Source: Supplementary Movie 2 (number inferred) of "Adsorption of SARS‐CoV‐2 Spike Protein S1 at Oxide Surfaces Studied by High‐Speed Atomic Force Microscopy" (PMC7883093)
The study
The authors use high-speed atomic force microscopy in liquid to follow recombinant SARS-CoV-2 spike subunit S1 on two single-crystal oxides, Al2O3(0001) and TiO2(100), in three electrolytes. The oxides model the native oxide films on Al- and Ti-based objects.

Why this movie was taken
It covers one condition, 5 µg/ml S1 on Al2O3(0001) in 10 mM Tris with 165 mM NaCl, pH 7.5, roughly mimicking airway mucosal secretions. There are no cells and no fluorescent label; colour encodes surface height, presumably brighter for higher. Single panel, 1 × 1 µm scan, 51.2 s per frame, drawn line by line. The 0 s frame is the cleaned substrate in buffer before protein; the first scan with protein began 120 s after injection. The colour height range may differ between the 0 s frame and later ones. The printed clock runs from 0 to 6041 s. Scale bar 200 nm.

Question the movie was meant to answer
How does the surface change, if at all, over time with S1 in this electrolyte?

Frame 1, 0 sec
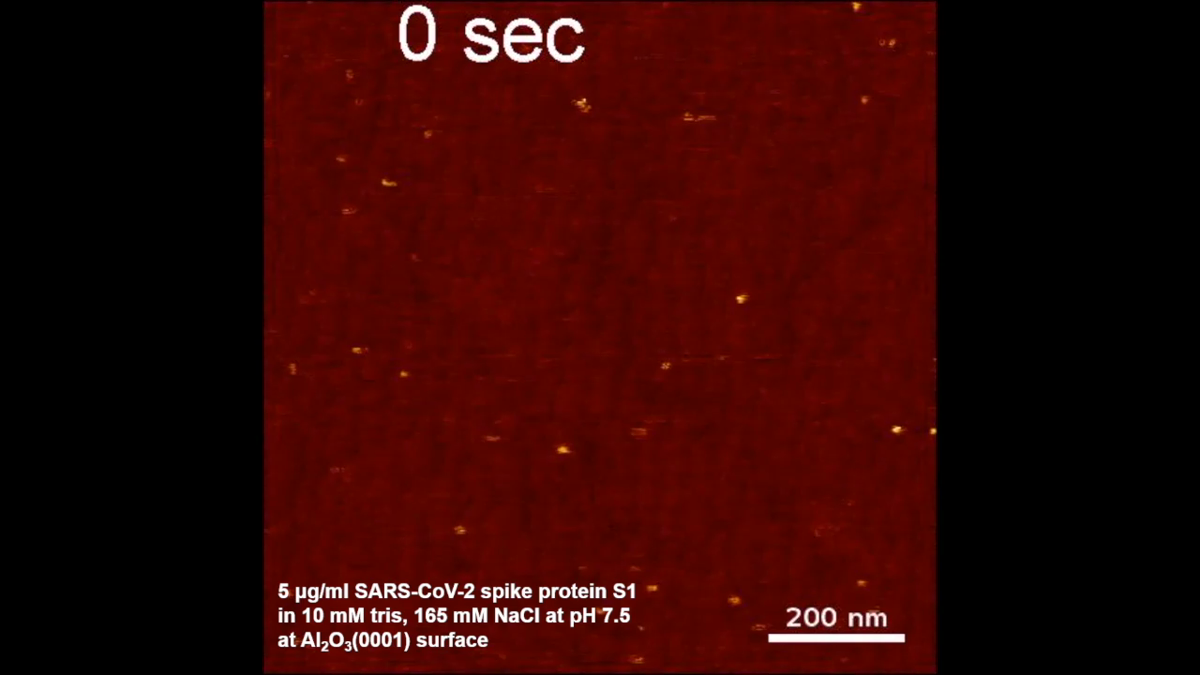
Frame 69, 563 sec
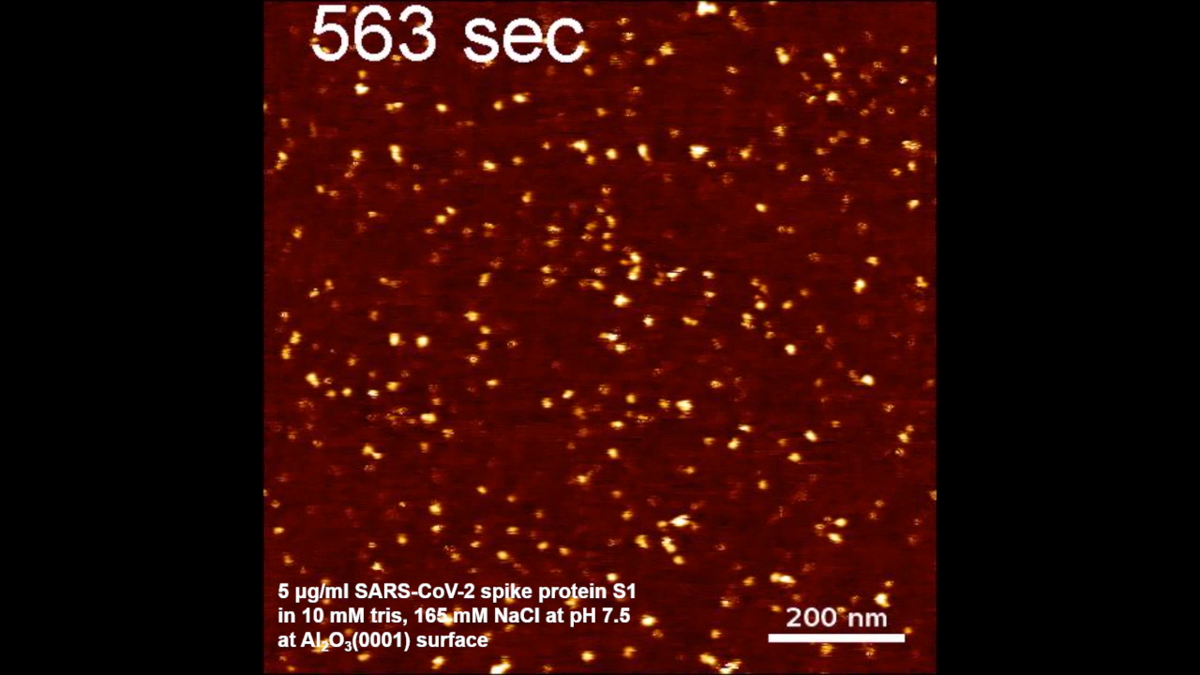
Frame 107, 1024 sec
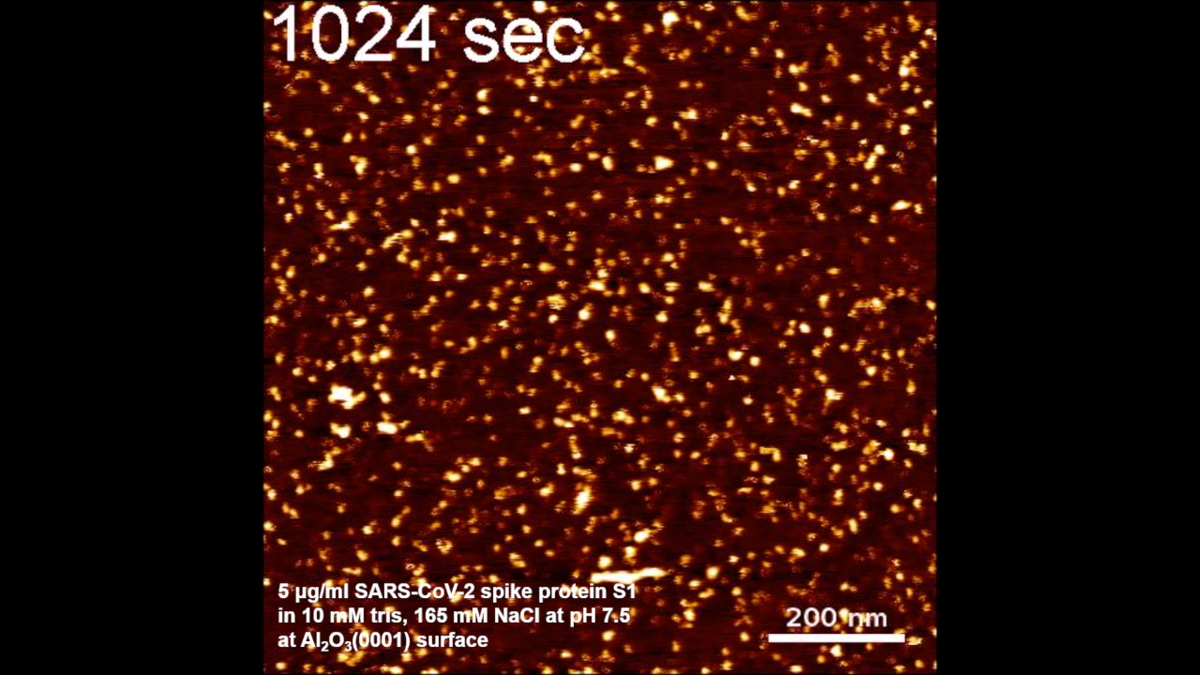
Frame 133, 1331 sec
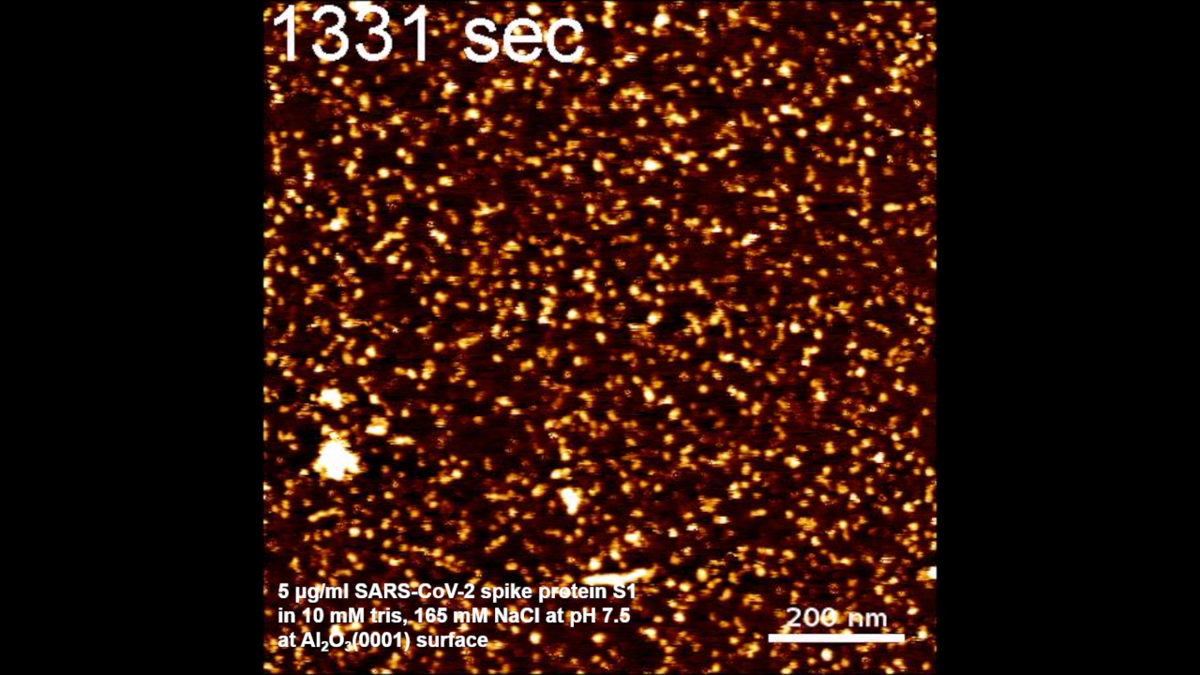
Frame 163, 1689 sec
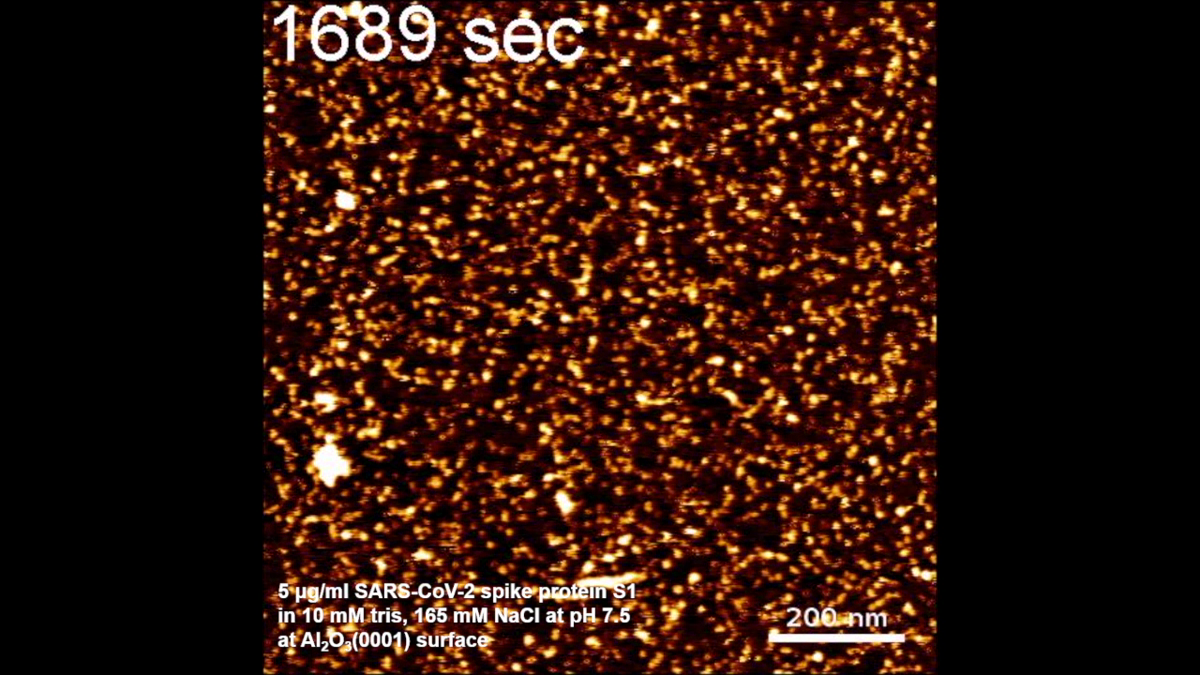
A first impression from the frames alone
S1 uptake stalls, then accelerates on a surface that is still mostly bare. Seen: particle number is level, or perhaps slightly lower by eye, from 153 to 563 s. It is visibly higher at 614 s and far higher at 819 and 1024 s. Established: simple diffusion-limited or Langmuir uptake should be fastest at the start and slow steadily, so a lag followed by a speed-up is not expected. Inference: adsorbed S1 may help later S1 to bind, the oxide may be slowly conditioned by Tris, salt or protein, the protein may have mixed late, or the tip force may have fallen. The start of the fast phase is close in time to the arrival of larger deposits, which favours a change in supply but does not prove it.

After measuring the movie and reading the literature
Spike protein uptake stalls, then speeds up
In one movie of one salt condition, a first small batch of viral spike protein landed on an aluminium-oxide crystal, almost no more built up for about five minutes, and then molecules landed about two and a half times faster while most of the surface was still bare; the cause, such as late mixing of the protein or a change at the surface, is untested.

No test available here identifies the cause, and there is one movie of this condition. What follows separates what is seen from what is not tested.

Seen, 1 of 1 movie: at the first scan about 140 particles per square micrometre were present. From 154 to 461 s the net gain was 2.4±2.8 per scan; from 614 to 1024 s it was 50±3. Three thresholds agree and a lag model fits far better than a simple exponential. The rise begins near 512 s. Drift declines smoothly, and the frozen 204 s frame is a video hold shared with sister movies.

Traffic continued during the pause: about 22 new persistent particles per square micrometre per scan, roughly matched by losses; later about 55, with a smaller share lost. Early turnover is inflated by registration error. The reader's refuting case, constant arrivals with only losses changing, fails.

Tip sweeping: strips never scanned before held 25 particles against 28 expected; hidden uptake at nearly the later rate predicts 47.5 (P=0.0003). Milder sweeping, 20 per scan, is not excluded. A tracked set widens and brightens around 614 s, so an imaging change may contribute.

Cooperativity: new detections lie near old ones in the pause (31% v 12%) and the fast phase (34% v 23%), which speaks for recruitment. But they also lie near particles that just vanished, as flicker or hops would give, and the standing pattern is never clustered at contact. Mild clumping at longer range exists in the pause (1.27±0.08 at 154 s) and fades later. Contact recruitment is not supported as the main cause; longer-range effects remain open.

Untested: why arrivals rose. I favour late mixing, about 40%: half the liquid was swapped and no flow is described. Against it, 140 particles were already bound at 51 s and the no-salt run was nearly full at its first scan. Slow conditioning of oxide or protein in salt is the main rival, about 25%. Deposits arrive after the onset.

Of four other movies counted, none shows a clear lag; the low-salt alumina run has a weak, confounded second rise. A fifth was not counted.

The source paper plots this lag in Fig. 3a and shows sparse fields at 171 and 632 s in Fig. S2, but fits a simple exponential and mentions only delayed adsorption. Its tip control is from the end of the run. The nearest opened paper saw delay, unstable molecules and rapid filling for cytochrome c. What is new is the early batch and plateau for S1 on alumina in this run: mainly a caution about its fitted time constant.

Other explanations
(1) Slow oxide or protein conditioning in 165 mM NaCl that raises sticking, about 25%. For: a well-mixed diffusion estimate (inference, about 2,000/um2 in 100 s) far exceeds uptake, so sticking may limit; loss fraction falls. Against: no marker; one movie. (2) Contact cooperativity, about 8%. For: new particles lie within 12 px of existing ones more than random sites, 31% v 12% in the stall (n=118) and 34% v 23% in the fast phase (n=209, nearly 4 standard errors). Against: new detections also lie near just-lost ones in stall, fast and late phases (27.5% v 8%, 25% v 8.5%, 27% v 15% within 16 px), so flicker, hops or residual drift can give it; late excess only 50% v 46%; static g(r) below 1 at contact. (3) Longer-range or solution cooperativity, including aggregates, about 12%. For: mild mid-range clumping in the stall, g(r) at 30-60 px 1.27±0.08 at 154 s and 1.12-1.14 at 358-461 s, and 1.31±0.15 at 16-30 px at 358 s. Against: it fades to 1.0 in the fast phase. (4) Tip removal in the stall, then lower force, about 10%. Against: never-scanned strips held 25 particles v 28.1 expected; hidden uptake of 45/um2/scan predicts 47.5 (P=0.0003), 30 gives P=0.009, but 20 is not excluded (P=0.06). For: a 37-particle set widens from about 55 to 65-70 px fwhm area at 614 s and brightens from about 510 to 560 between 410-461 s and 717-768 s, so tip, force or feedback may have changed. (5) Display, clock or freeze artefact, about 5%: three thresholds agree, drift smooth.

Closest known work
Nearest: PMC4324961 (opened), HS-AFM of cytochrome c on a SAM-coated gold electrode: nothing until about 340 s after injection (assigned to diffusion), short-lived molecules at 340-430 s, then rapid filling; S-shaped curve read as cooperative. Same: delay, unstable early molecules, acceleration. Left as new: an initial batch followed by a plateau, for S1 on alumina in high salt, with arrival/loss counts and a fresh-strip tip test. PMC7883093 (opened): same data, lag plotted in Fig. 3a, not discussed. PMC9604293 (opened): RBD subunit by QCM/OWLS under flow, linear then plateau on silica, no lag in the passages read; attributes slow high-salt uptake in PMC7883093 to aggregation. PMC11241403 (opened): cytochrome c on clay, cooperative above one third coverage, an isotherm; here the rise starts near 5% area. PMC8124256: search abstract only.

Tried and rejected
Missing scans or video freeze as cause. Strong tip sweeping, with limits: never-scanned area is only 0.17 um2 summed over scans, no known tip effect served as positive control, and the two other alumina movies likewise showed no excess (114 v 122.9; 443 v 444.9), so the test's sensitivity is shown by calculation only. Threshold effect. Contact nucleation as main cause, though the fast-phase excess speaks for some. Shift-only tracking was superseded by affine tracking. Deposits as trigger: they come after the onset. Constant arrivals with only losses changing: arrivals rose too.

